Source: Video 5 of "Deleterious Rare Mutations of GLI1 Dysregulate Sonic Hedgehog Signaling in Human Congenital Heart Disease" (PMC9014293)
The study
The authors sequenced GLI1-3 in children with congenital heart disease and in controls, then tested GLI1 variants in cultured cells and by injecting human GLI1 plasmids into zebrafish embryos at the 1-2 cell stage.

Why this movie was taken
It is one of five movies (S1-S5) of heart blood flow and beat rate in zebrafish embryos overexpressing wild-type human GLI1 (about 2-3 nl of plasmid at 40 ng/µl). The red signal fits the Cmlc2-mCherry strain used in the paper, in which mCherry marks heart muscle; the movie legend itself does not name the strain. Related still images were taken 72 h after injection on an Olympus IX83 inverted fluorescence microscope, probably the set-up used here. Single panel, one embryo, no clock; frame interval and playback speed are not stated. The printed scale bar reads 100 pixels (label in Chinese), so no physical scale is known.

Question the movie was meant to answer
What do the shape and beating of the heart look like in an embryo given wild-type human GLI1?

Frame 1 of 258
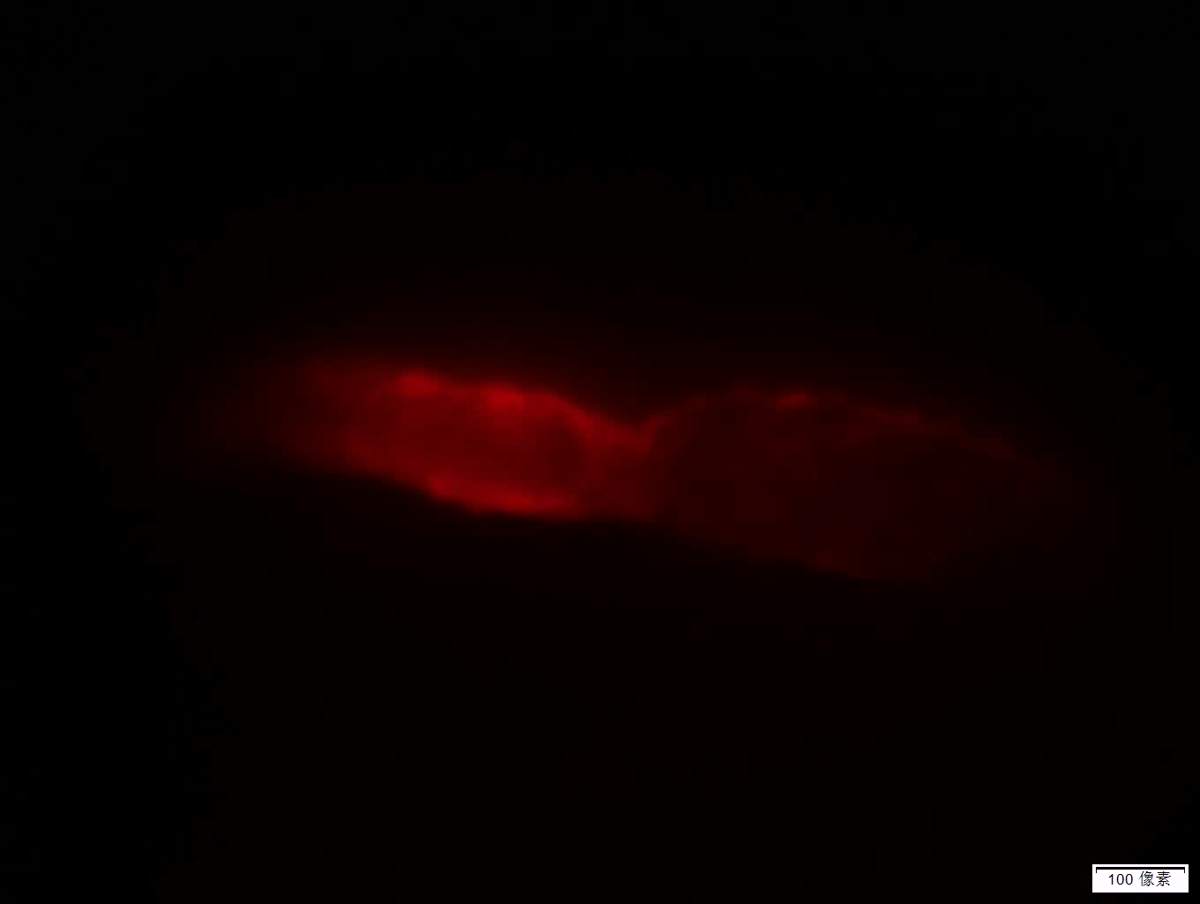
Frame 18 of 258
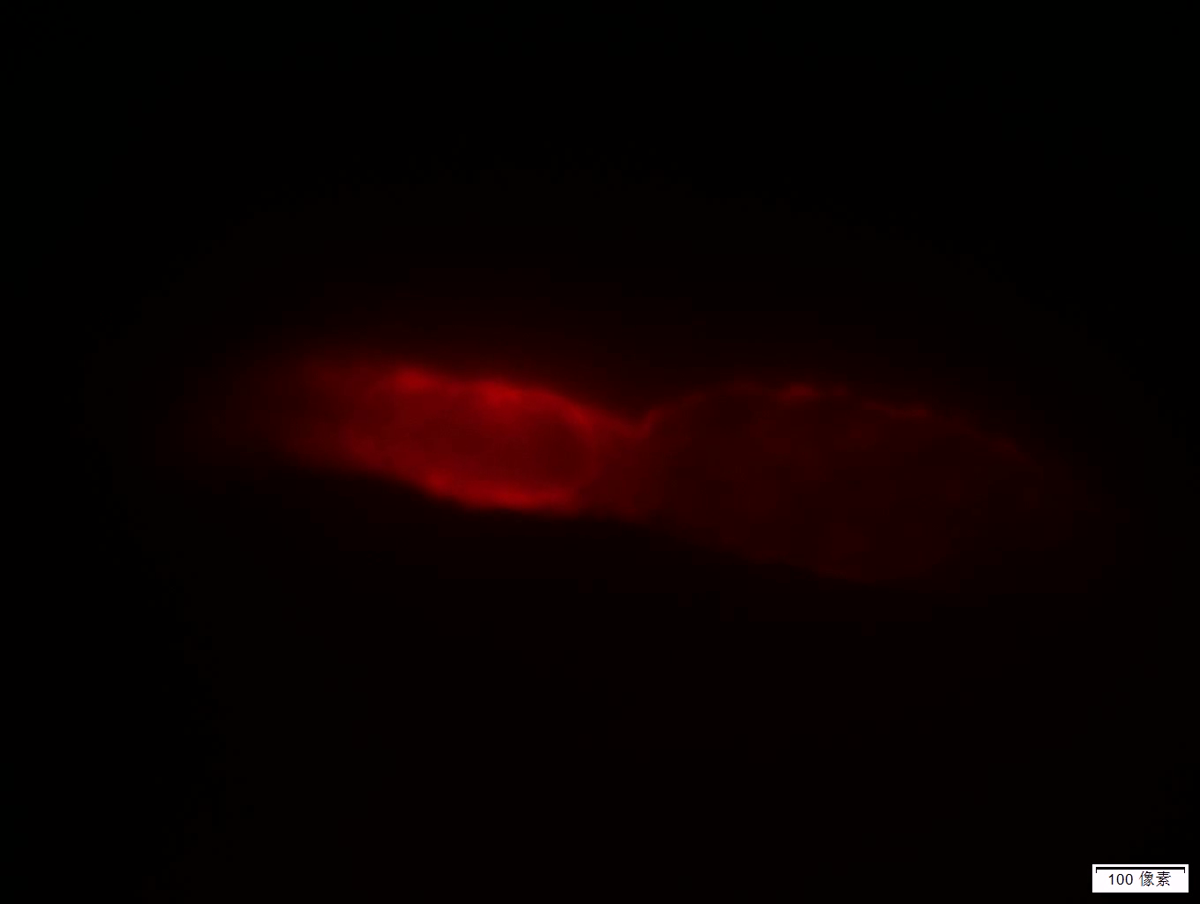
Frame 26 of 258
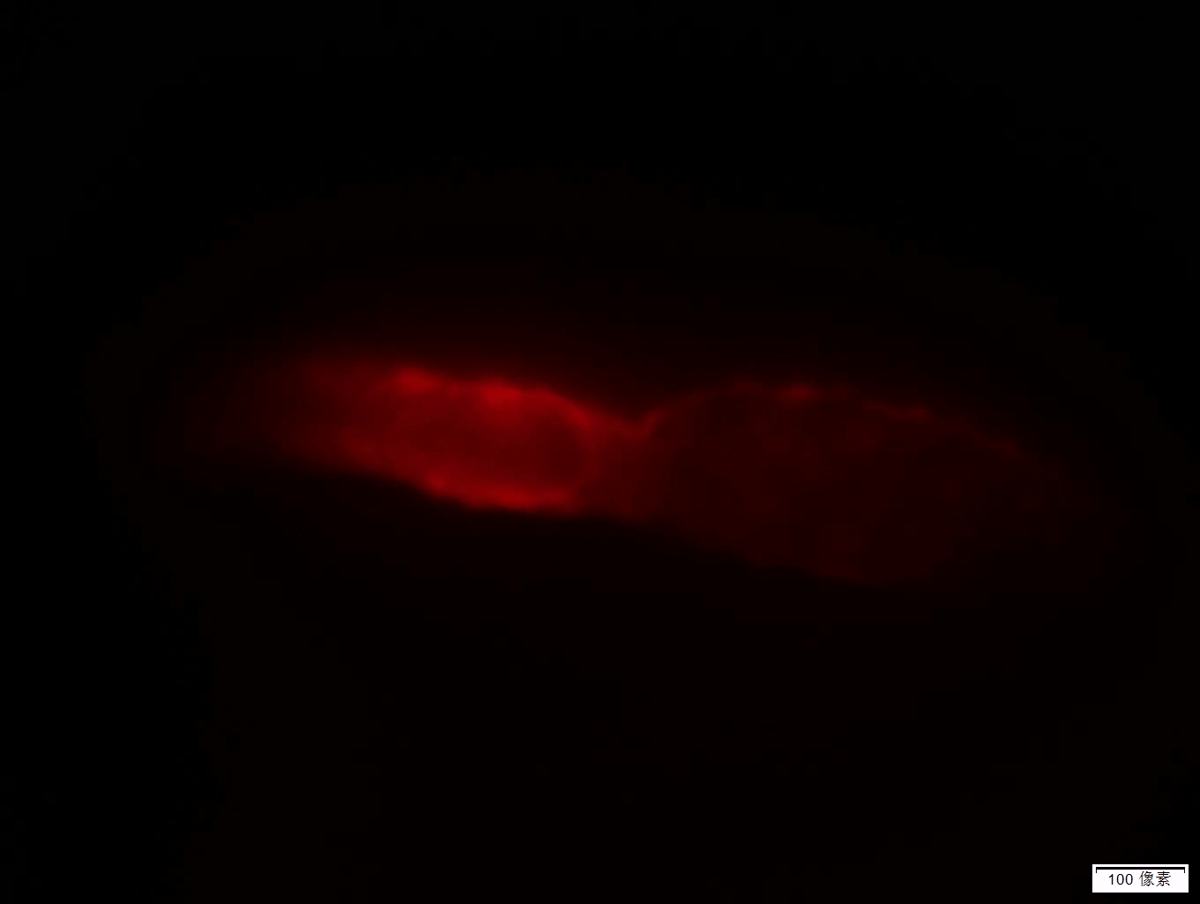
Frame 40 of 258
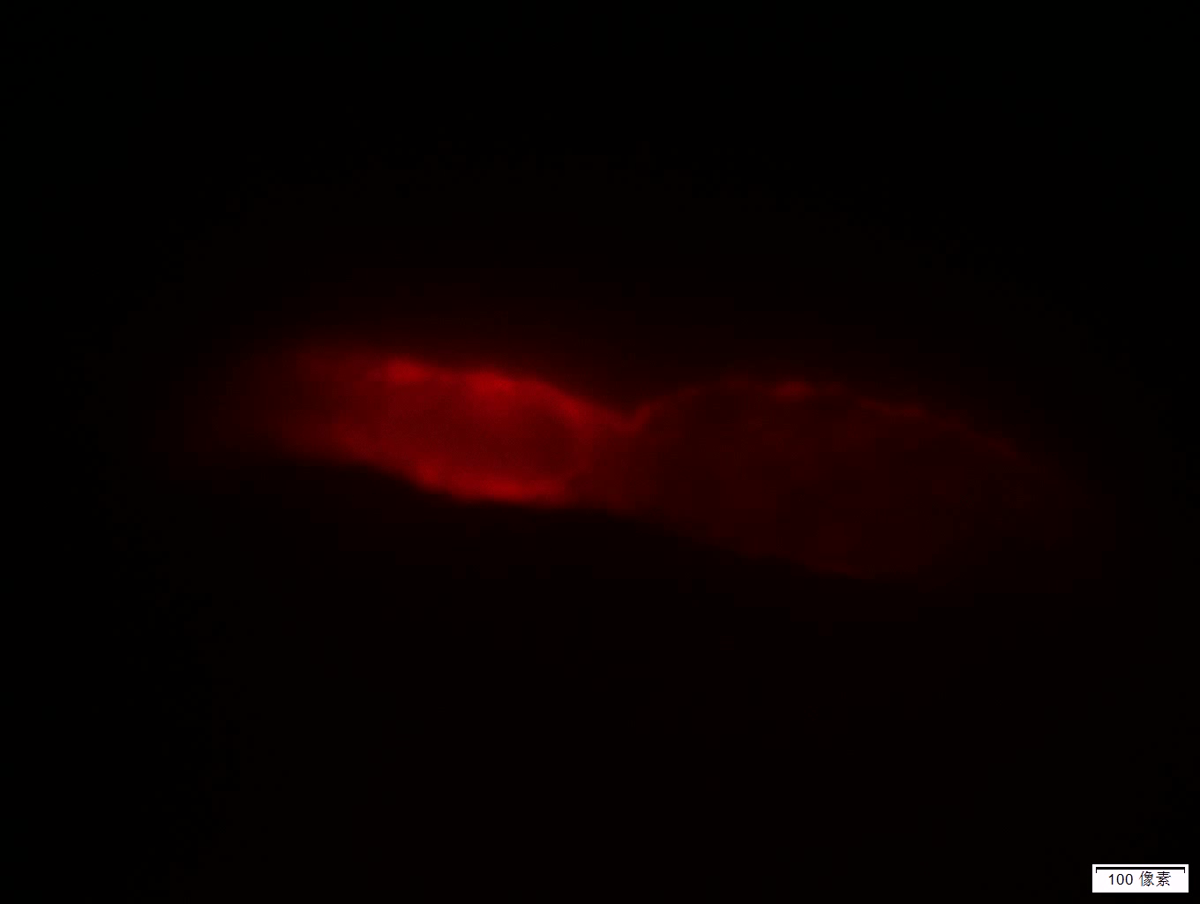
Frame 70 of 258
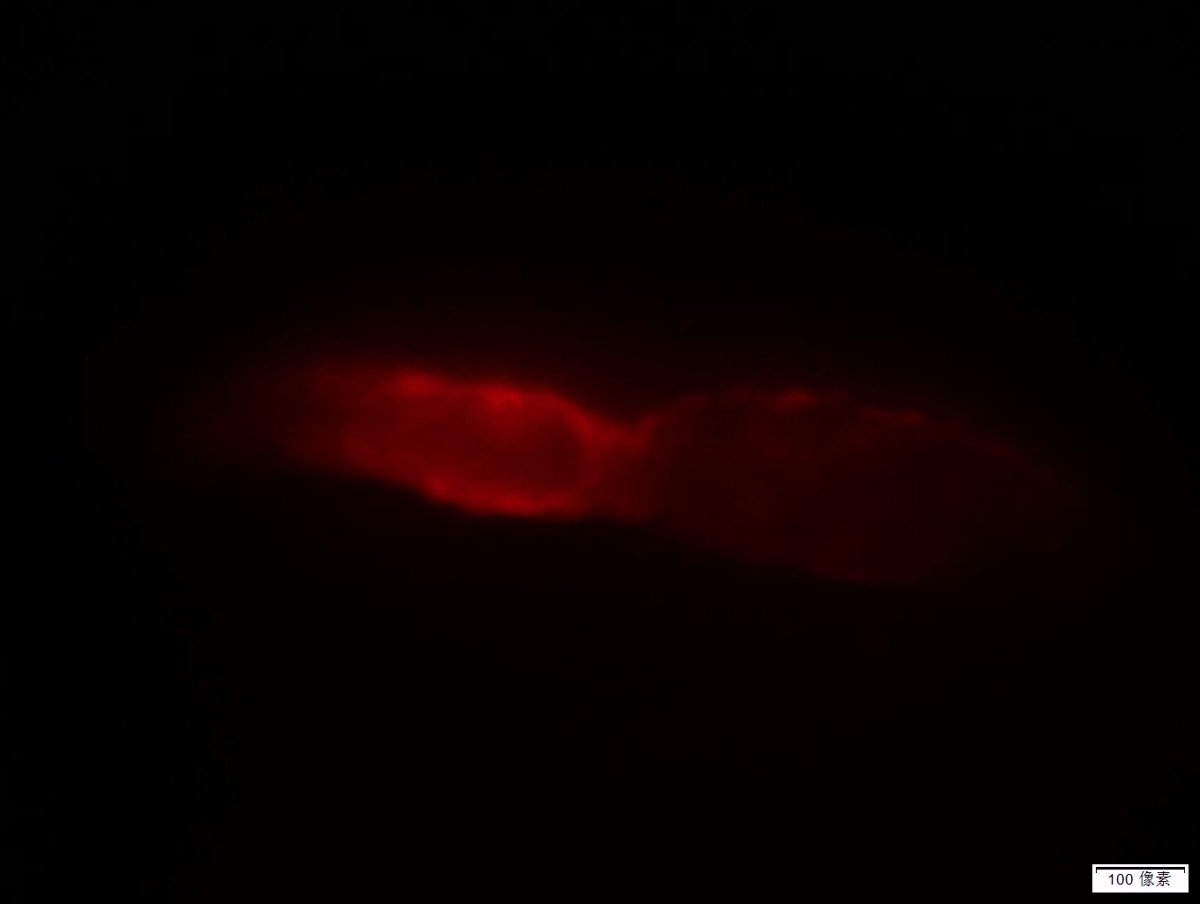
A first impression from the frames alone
The heart is mechanically still for most of each cycle. Seen: in all eight beats a short burst of motion (about 11 to 13 frames) is followed by some 20 or more frames in which ventricle, canal and atrium hold still. The kymograph shows the same flat stretches. The resting fraction, about 60 to 65 percent, does not depend on playback speed. Established: an unstressed zebrafish heart at about three days beats two to three times a second with little true rest. Inference: the pacemaker fires slowly relative to contraction time, with conduction to the ventricle intact because every atrial beat is followed by a ventricular one. Fewer or weaker inflow pacemaker cells, altered Hedgehog output, anaesthesia, cooling or general sickness could all do this.

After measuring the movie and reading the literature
Four malformed hearts pause; one normal heart doesn't
In a stretched, malformed heart from a zebrafish embryo given extra human GLI1, the muscle lies still for about two thirds of every beat cycle; all four malformed hearts filmed pause to some degree and the single 'normal' heart does not, which most likely reflects slow beating in sick embryos, although the cause was not tested.

What could not be tested comes first. No uninjected, empty-vector or equally malformed control heart was filmed, and no frame rate, temperature or anaesthetic record was found. The cause of the pauses is therefore untested.

What is seen is firm. Two frames in every ten are copies, a padding found in all five movies, so I removed them. In the main movie 8 of 8 bursts are separated by rests. Activity lasts about 9.5 steps and rest about 21, a rest fraction of 0.66; 133 of 207 steps are still, equally in both halves. Ventricle, canal and atrium all rest, though a pixel or two of slow filling in the dim atrium cannot be excluded.

Each beat is ordered. In 7 of 7 beats whose start was filmed the canal is pulled first toward the atrium and then toward the ventricle; the first pull is clear in five and marginal in two. This supports one-to-one activation, but motion is not an electrical recording.

All four companion movies were opened. The three other abnormal hearts pause (87/203, 98/169 and 83/140 still steps) and the one normal heart does not (2/260). Thinned to the normal heart's few samples per beat, the abnormal hearts still show 0.20 to 0.42 still steps, so coarse sampling does not make the contrast. The amount of rest varies: it changes within S2, and stricter segmentation gives lower values for S2 and S4. One normal embryo against four chosen as abnormal is a contrast, not a statistic.

If frame rates match, an inference, the main heart beats about six times slower than the normal one. Its active phase is also about twice a whole normal beat, which counts against slow firing alone.

The paper names abnormal beat rate but measures neither rate nor pauses; Figure 5 shows stills and counts of pericardial abnormality. The nearest paper opened, on dlst mutants, reports slow, regular, sequential beats with oedema in a normally shaped heart. The idea that excess Hedgehog removes pacemaker cells is weakened by work in which raising Hedgehog left inflow cells unchanged. Anaesthetic and cold also slow the heart.

My reading is slow beating with long diastole in a severely malformed embryo, most likely secondary to malformation or sickness. What is new is the measurement, not the kind of event. The deciding test is timed recording of injected, vector and equally oedematous non-GLI1 siblings at fixed temperature without anaesthetic, with external pacing.

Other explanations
1. Copied frames or codec: excluded as the cause. Copies occur in beats and rests alike, and fresh frames within rests are still.
2. Anaesthesia or cold: not excluded (about 0.2). High-dose MS-222 lowers rate and wall motion, and lower temperature lowers rate (PMC2291041). S1 not resting argues against it only if handling was the same, which is unknown.
3. Fewer inflow pacemaker cells through excess Hedgehog output: untested here, weakened by print (about 0.07). shh mRNA or SAG left Isl1+ inflow cell number unchanged; the slow hearts were smo loss-of-function with more inflow cells (PMC12863301). Those authors say their Hedgehog increase may not have been high enough.
4. Block between atrium and ventricle: no dropped ventricular pull in 7 of 7 beats of the main movie. In S4 one interval is about twice the others (31 frames against 13-17), so a dropped or weak beat there is possible.
5. Different frame rates between movies: would change the sixfold comparison, not the rest fraction.
6. Aliasing of S1: would make S1 faster still; does not remove the contrast.
7. Selection: S2-S5 were chosen as abnormal, so four of four says nothing about how common pauses are after GLI1.

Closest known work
Nearest, opened: PMC4335124, zebrafish dlst/schneckentempo mutants: 81 vs 143 beats/min at 72 hpf, regular 1:1 beats, pericardial oedema, pacemaker fault shown by calcium imaging and pacing. Same: slow, regular, sequential beats. Differs: normal shape and contractility at 72 hpf, different gene; no rest fraction in the passages read.
PMC9014293 (source, opened): same movies; names abnormal beat rate, does not measure it.
PMC12863301 (opened): same pathway; smo mutants slow with more inflow cells; increased Hedgehog leaves inflow cell number unchanged.
PMC2291041 (opened): MS-222 and temperature effects on wall motion.
PMC12561586, PMC9231182 (search results only): slow malformed oedematous hearts after toxicants.
Left as new: only the measured rest fractions in these five movies and their contrast with the one normal heart.

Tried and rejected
Raw frame differences: dominated by keyframe refresh and copies. Threshold areas: chamber areas change by a few percent and mix brightness with size, so no ejection fraction is claimed. Beats per minute: no frame rate in the decoded files. Burst segmentation in S2 and S4 merged beats (87-, 34- and 23-step bursts) and gave lower rest fractions, S2 0.33 and S4 0.42 (S3 0.54), than the whole-movie counts of 0.41 and 0.60 (S3 0.58). Atrial line x=920: edge detection failed.

